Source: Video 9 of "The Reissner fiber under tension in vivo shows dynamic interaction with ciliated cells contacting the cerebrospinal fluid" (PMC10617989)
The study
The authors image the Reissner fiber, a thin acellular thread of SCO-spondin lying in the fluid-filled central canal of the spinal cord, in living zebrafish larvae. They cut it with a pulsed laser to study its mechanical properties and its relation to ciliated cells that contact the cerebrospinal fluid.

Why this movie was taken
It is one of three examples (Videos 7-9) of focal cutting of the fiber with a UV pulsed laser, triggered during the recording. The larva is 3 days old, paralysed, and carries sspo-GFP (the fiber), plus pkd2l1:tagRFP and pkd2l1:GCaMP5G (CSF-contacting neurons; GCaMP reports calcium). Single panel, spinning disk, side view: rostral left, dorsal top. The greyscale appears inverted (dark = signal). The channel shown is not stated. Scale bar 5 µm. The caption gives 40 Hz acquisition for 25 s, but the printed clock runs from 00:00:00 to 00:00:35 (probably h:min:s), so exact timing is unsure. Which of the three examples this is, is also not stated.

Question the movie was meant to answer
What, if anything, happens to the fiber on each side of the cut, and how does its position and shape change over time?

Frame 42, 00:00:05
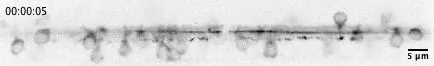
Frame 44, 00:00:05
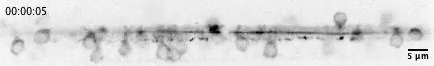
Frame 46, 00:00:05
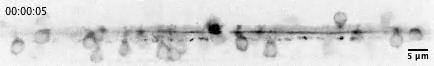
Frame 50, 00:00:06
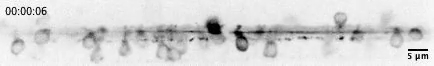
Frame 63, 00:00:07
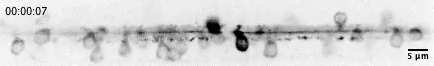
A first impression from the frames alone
Both stumps hold still for seconds after the flash, then let go together. Seen: a gap of about 2 µm is present in the first frame after the flash, yet both stumps stay straight and almost fixed until about frame 70 (about 3.5 clock seconds). Both then start sliding in opposite directions at the same displayed step. Established: a freely cut tensioned thread should begin recoiling almost at once. Inference: a few bleached, unseen strands still carried the load across the gap and failed late, which would make the fiber a bundle with time-dependent rupture. Two adhesions failing together, or a second laser pulse, are alternatives. If the clip really lasts 25 s rather than 35 s, the pause is nearer 2.5 s.

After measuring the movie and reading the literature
Cut fiber's delayed release was probably a second shot
In one fish the fiber looked cut but did not move for about 3.5 seconds; at the moment it sprang apart, nearby cells dimmed and recovered just as they had after the first laser flash, so a second laser pulse hidden between displayed frames probably finished the cut.

The test that would settle this could not be run: neither the laser log nor the raw 40 Hz frames are available, and no second flash is visible. What follows concerns one event in one fish.

The Reissner fiber is a thread under tension, so a clean cut should make both ends spring back at once. In Video 9 they do not. The flash fills frame 41 and a gap of about 2 µm is present at frame 42, yet both stumps stay in place until frame 69 and slide apart at frame 70. By the clock that is about 3.5 s. The observation is real and no splice shows. Neither of the two comparable movies has such a hold.

The first reader proposed that unseen strands held the load and broke late, with a second pulse as an alternative. The pixels favour the second pulse. After the visible flash, structures near the gap lost fluorescence and recovered within about a second. At frame 70 this happens again: 4 of 4 near structures show their largest drop of 234 frames, and 0 of 10 distant ones do; the recovery runs alike in 2 of 3 followed. Over pixels the match to the flash pattern is 8.7 standard deviations above other frames, and the haze loses most at the same place. Sliding of the fiber does not produce the pattern here or in Videos 7 and 8. The file probably keeps one raw frame in five, so a 20-ms pulse can be missed; Video 7's cut shows no flash either.

Several measurements go against this. The ventral neuron beside the cut dims from frame 68, before the inferred pulse. One near structure recovers more slowly than after the flash, another drops three times more, and over all 14 structures the two drops correlate only at 0.58. Bright puncta show no step. I put the second pulse at 0.85.

Part of the first interpretation may stand: after the first shot the fiber looked interrupted but still held tension. This is inferred from the pause; the gap contrast that vanishes at release is weak and lies at the gap edges. Spontaneous late rupture is not needed, though not excluded.

The paper does not mention a pause or second pulse. This recording is Figure 3C, and its traces in Figure 3D rise from time zero, which fits timing from the release (inference). The published retraction may be sound; the movie misleads because the visible flash is probably not the one that released the fiber.

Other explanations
Delayed spontaneous rupture of residual strands (first reader): about 0.08. For: the stumps stayed taut, and gap contrast of 5-8 falls to zero at frame 70. Against: it does not predict that 4 of 4 near cells drop and recover as after the flash.
Both stumps stuck to the two activated neurons and slipped together: about 0.04. For: the stumps end at those cells; the ventral cell dims at 68-70 and recovers at 71, with no lateral shift above 0.25 px, so a shift in depth is possible. Against: needs two slips in one displayed frame, and does not predict the pattern.
Compression, brightness step, focus jump, or sudden loss of fiber blur: about 0.03. Against: regions far left and far right change by -0.3 and 0.0 grey levels against +1.9 and +0.95 near the cut; sliding frames do not reproduce it. I could not inspect codec keyframes.
Spliced or repeated frames: rejected.

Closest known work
Nearest opened: PMC10617989 (source). Same recording, retraction after one pulse, fast or slow, some ends staying in the field. Left as new here: only that this example holds for about 3.5 s and that its release coincides with a flash-like dimming, which is a correction to how the movie is read, not new biology.
PMC7591253 (opened, searched for ablation/laser/cut, no match): same lab, Reissner fiber signalling.
PMC13734012 (not opened, opening of abstract only): recoil of collagen fibers after femtosecond ablation; delayed release not checked.
PMC7796129 (not opened, opening of abstract only): rupture of ceramic fiber bundles.
PMC6089837 (not opened): Reissner fiber and body axis; background.

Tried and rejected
Residual bridge in the gap: weak, edge-dominated, not decisive. Creep of the stumps: none reliable on the rostral side, caudal estimate unreliable. Lateral tug on the ventral neuron: no shift above 0.25 px. Step in ventral puncta at frame 70: none, too noisy or saturated. Automatic tip tracking failed because static structures captured the tip, so kymographs were used. Videos 7 and 8 as controls for the dimming: null frames are quiet, but the cut itself is confounded by lost fiber light. Searches for delayed recoil or a partly cut Reissner fiber found no match.

